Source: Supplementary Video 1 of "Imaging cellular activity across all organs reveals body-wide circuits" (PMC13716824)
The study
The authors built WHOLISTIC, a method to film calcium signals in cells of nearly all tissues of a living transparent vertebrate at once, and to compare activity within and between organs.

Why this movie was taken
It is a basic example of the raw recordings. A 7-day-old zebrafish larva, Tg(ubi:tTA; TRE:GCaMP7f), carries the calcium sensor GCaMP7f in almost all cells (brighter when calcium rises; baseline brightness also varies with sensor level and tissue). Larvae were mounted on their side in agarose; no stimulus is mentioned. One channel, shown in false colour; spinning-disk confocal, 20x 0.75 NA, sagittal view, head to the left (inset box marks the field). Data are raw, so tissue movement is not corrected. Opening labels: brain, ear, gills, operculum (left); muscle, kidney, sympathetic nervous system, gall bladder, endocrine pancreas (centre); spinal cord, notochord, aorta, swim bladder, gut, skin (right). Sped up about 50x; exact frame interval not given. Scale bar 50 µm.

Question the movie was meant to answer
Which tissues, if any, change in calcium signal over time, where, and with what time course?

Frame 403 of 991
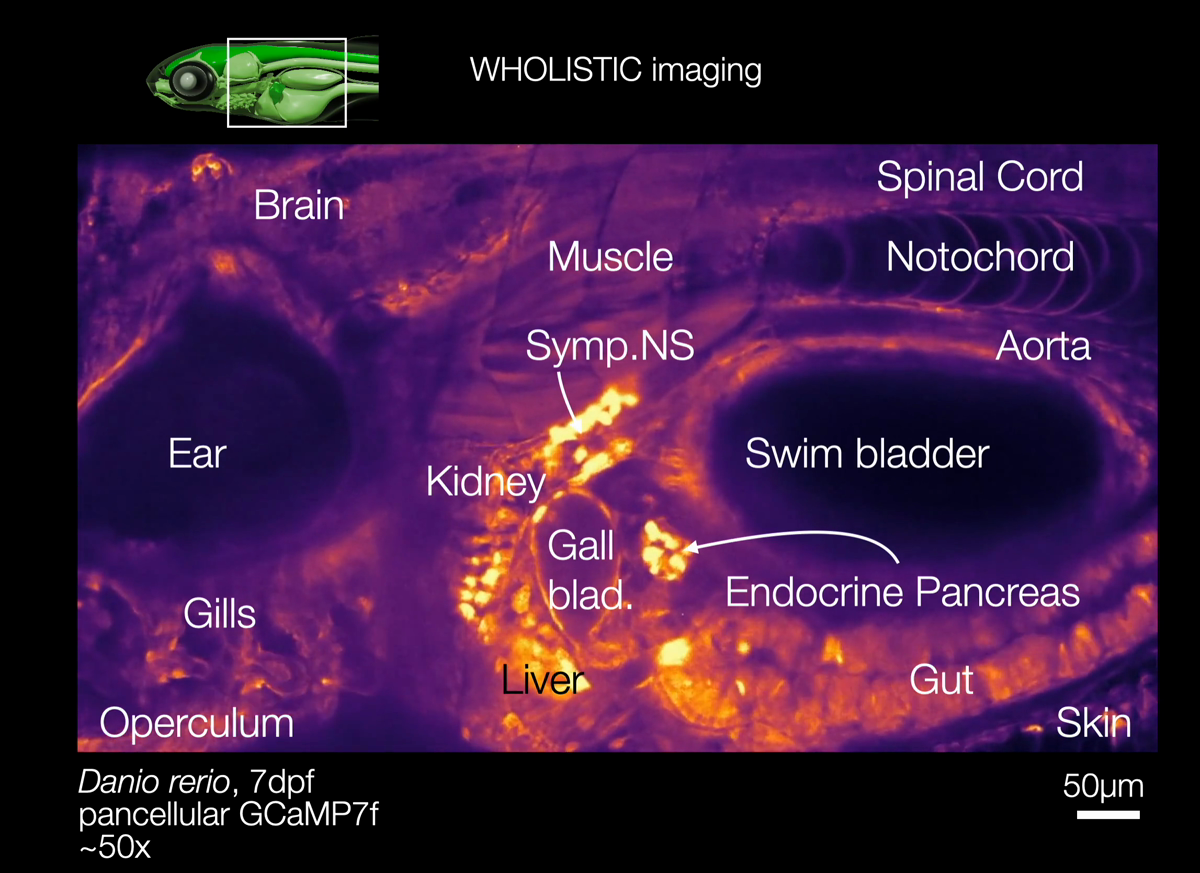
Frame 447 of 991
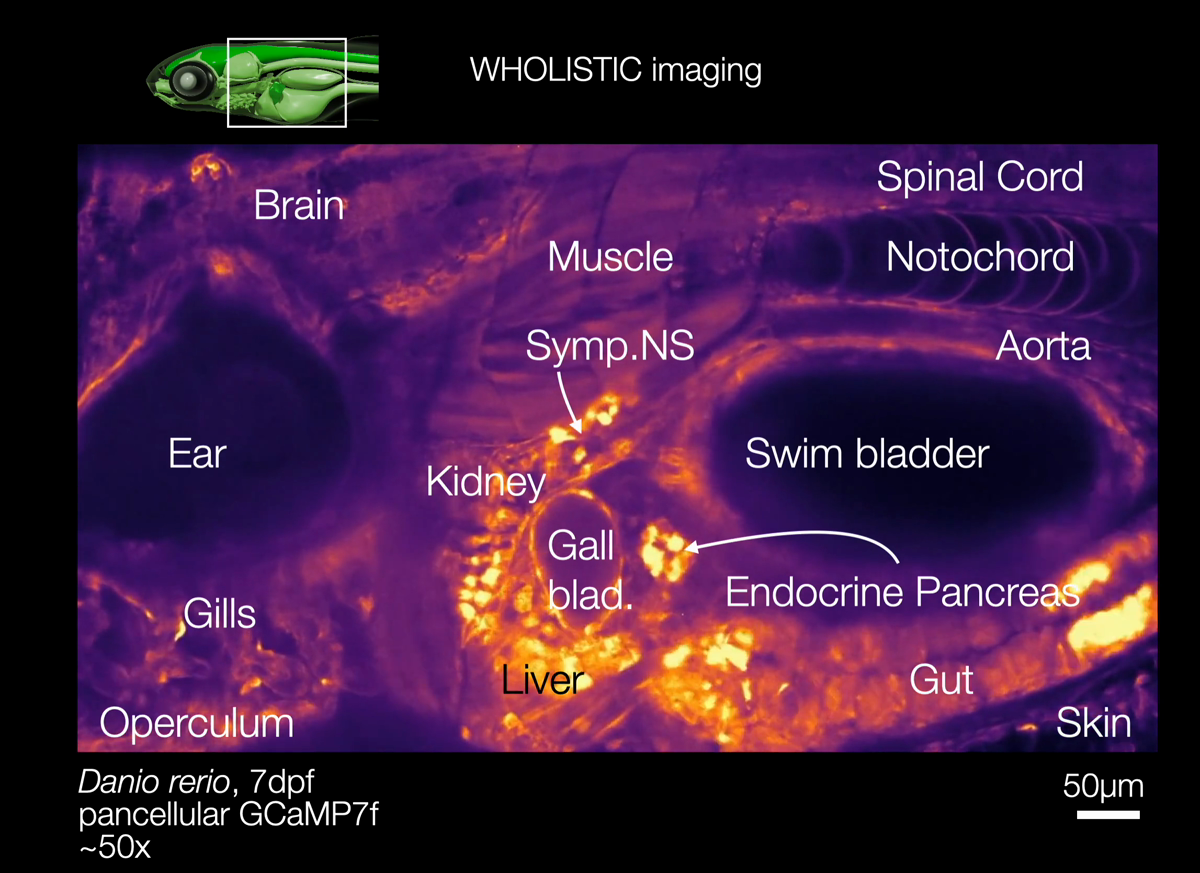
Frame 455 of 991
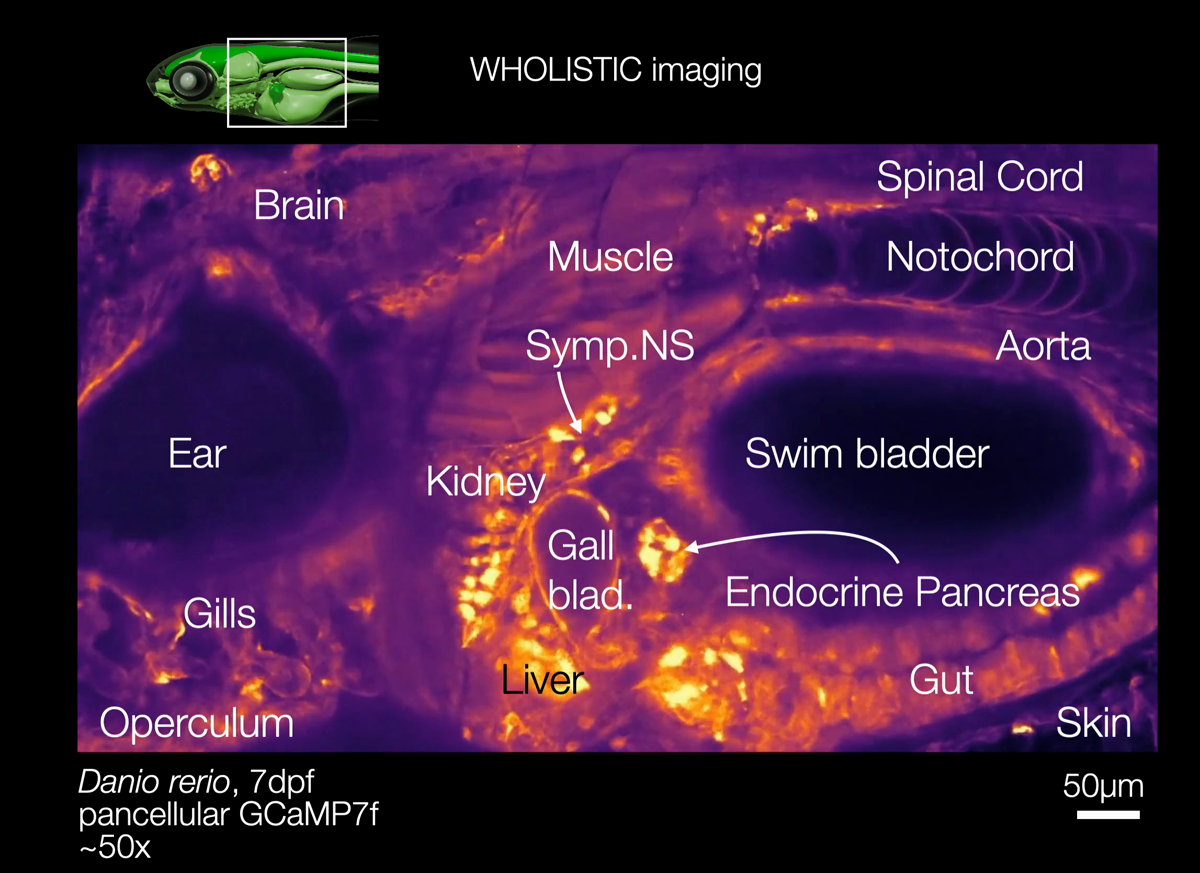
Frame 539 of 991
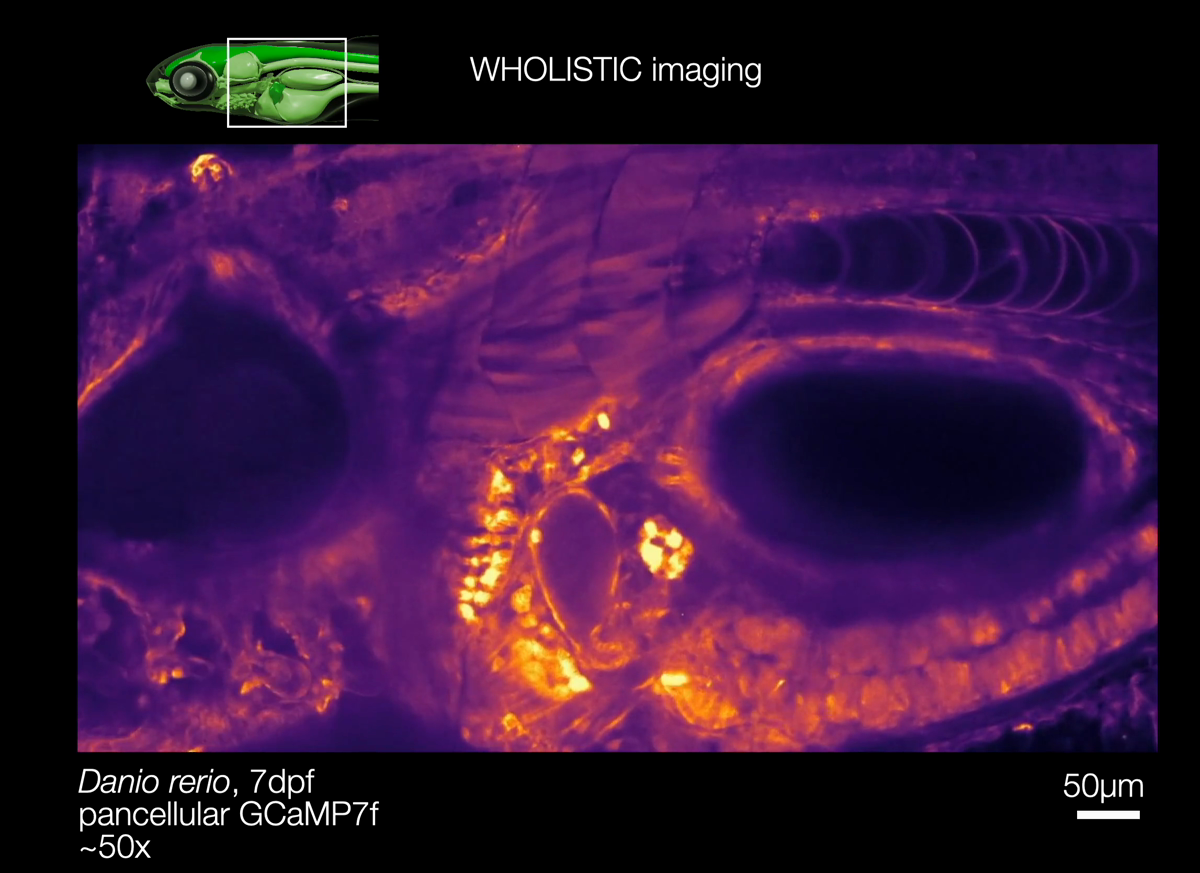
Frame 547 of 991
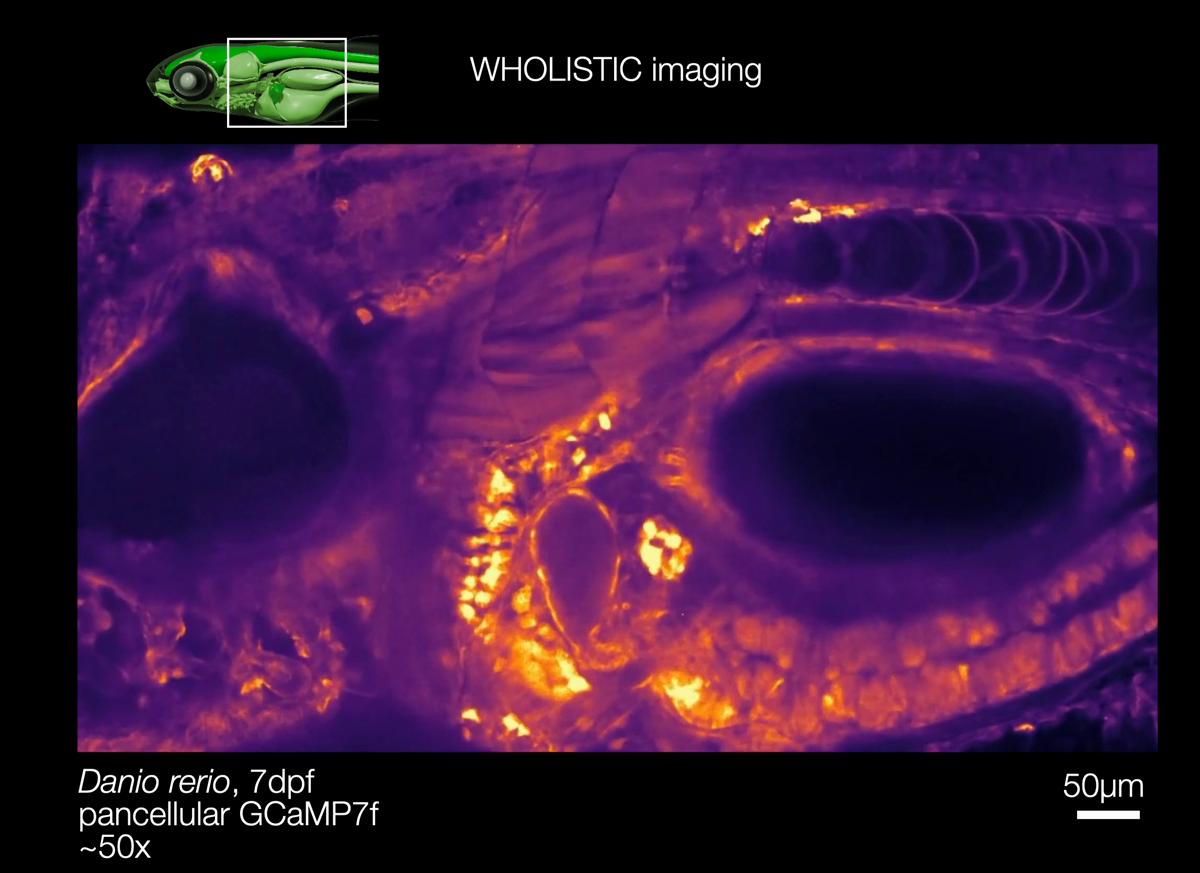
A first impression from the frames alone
Facing groups of gut epithelial cells raise calcium together across the narrow lumen. Seen: short flares near 335, strongly at 447, at 651, around 707 and at 751 appear in both walls at about the same level, usually with muscle quiet and cell columns barely moving. They fade within one or two recorded images. Inference: a ring of coupled epithelium cut twice by the section, or a shared luminal trigger such as bacteria, ATP or nutrients, would make both walls flare together. Local enteric input is another possibility.

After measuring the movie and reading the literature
Facing gut walls flash calcium together
In one resting zebrafish larva, short stretches of gut lining lit up with calcium for a few seconds, and in 20 of 24 flashes of the lower wall the facing upper wall lit up too.

What could not be tested comes first. This is one fish and one optical plane. Whether the flares are rings, and what triggers them, needs volumetric imaging and perturbation. The one other movie that could repeat the finding, of hindgut, moves strongly and gives only one weak candidate patch.

The observation itself holds. Below the swim bladder the section runs along the gut, so the epithelium appears as two rows of columnar cells with a thin dark lumen between. Groups of cells in both rows brighten for one or two recorded images, roughly 3 to 7 seconds, then fade (rate).

I straightened the gut and measured each wall separately. Of 24 lower-wall events above 0.3, 20 had an upper partner, against about 7 and at most 13 by chance; 18 of those 20 peaked in the same image. Above 0.5 it was 15 of 15 for the lower wall and 16 of 22 for the upper. Facing points correlate at 0.70, against 0.20 at most after shifting one wall in time. The match falls to about 0.2 at one image of lag and vanishes by 96 px, about 80 µm.

Some measurements cut the other way. Four events on each wall have no partner, three of the lower four at the window edge. Three of 19 event images show high local motion, and muscle is active in two. Some blur reaches the lumen. After 799, when the gut has shifted, pairing stops and flares are one-walled.

Ordinary causes still do poorly. Median displacement is alike in event and other images, and the rise has two peaks with a dip at the lumen in all 19 profiles. A static membrane label in another fish changes far less, though that is a rough control. Flares are not tied to twitches (p = 0.47).

So paired epithelial activity is shown. A sleeve round the tube is inferred at about even odds, and epithelial spread, luminal cues and circular nerve or muscle input remain equally open.

The paper names enteric tissue as oscillatory and gut sub-regions as ensembles; no passage found describes facing walls flaring together. Its figures could not be opened. The nearest paper opened reports multicellular enterocyte calcium waves in Drosophila. What is left as new is the facing-wall pairing in a live vertebrate.

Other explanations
1) Motion or focus change. For: unregistered data; 3 of 19 event images have high motion. Against: medians alike; gut in the static mCherry movie reaches 0.19 at the 99.9th percentile against 1.19 in GCaMP, though its single maximum was 0.52 and fish and display differ. About 3%.
2) Blur from one wall onto the other. For: rise in lumen and above the upper wall (27, 39 units); it may inflate r. Against: lumen dip in all 19 event profiles and different cell outlines on each wall. About 4% as whole cause.
3) Chance coincidence: excluded by time-shift tests, under 1%.
4) Epithelial spread (gap junctions or released ATP) alone: about 1 in 3 as mechanism; fly precedent; no spread resolved within a patch. Untested.
5) Luminal trigger (food, bacteria, stretch): about 1 in 3; fish were reared on rotifers; no luminal object resolved. Untested.
6) Circular muscle or enteric nerve input: about 1 in 3; no extra motion, but smooth muscle calcium is not resolved. Untested.
7) Body twitch as trigger or consequence: 3 of 6 muscle events had a flare in the same or previous two images, p = 0.47, not supported.

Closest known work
Nearest, opened by passages: PMC9450890, Drosophila midgut ex vivo, rhythmic multicellular enterocyte calcium waves lost on gap-junction block. Same: spontaneous group activity in gut epithelium. Left as new: seconds-long paired flares on facing walls in a live vertebrate (one fish).
PMC10461974 (opened): Drosophila; enteric neurons trigger enterocyte calcium that spreads by gap junctions in regeneration. Differs: fly, injury.
PMC5159486 (opened): mouse in vivo; fewer than 1% of epithelial cells show sporadic small signals, more striking in germ-free mice. Differs: no coordinated patches in passages read.
PMC8821699 (opened): zebrafish gut circular muscle events of 9.6-106 s, weak constrictions about 1/min. Differs: muscle, longer.
PMC6937151 (opened): zebrafish enteroendocrine responses to nutrients. Differs: scattered cells.
PMC10790754 (abstract only): rotavirus-linked calcium waves in cultured cells.

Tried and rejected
One wall leading: lag correlations 0.15 and 0.22 in the full stretch give no leader. Long-lit upper-wall cells as starters: one glows without a paired flare at 607-627. Flares preceding twitches (447/451, 751/755): p = 0.47. Video 3 kymographs stay dominated by movement after alignment, so not used as positive evidence. Positions x < 100 px of the straightened gut were left out because the lumen could not be traced. Time after 771 was left out of the counts because the gut shifted; pairing is mostly absent there.

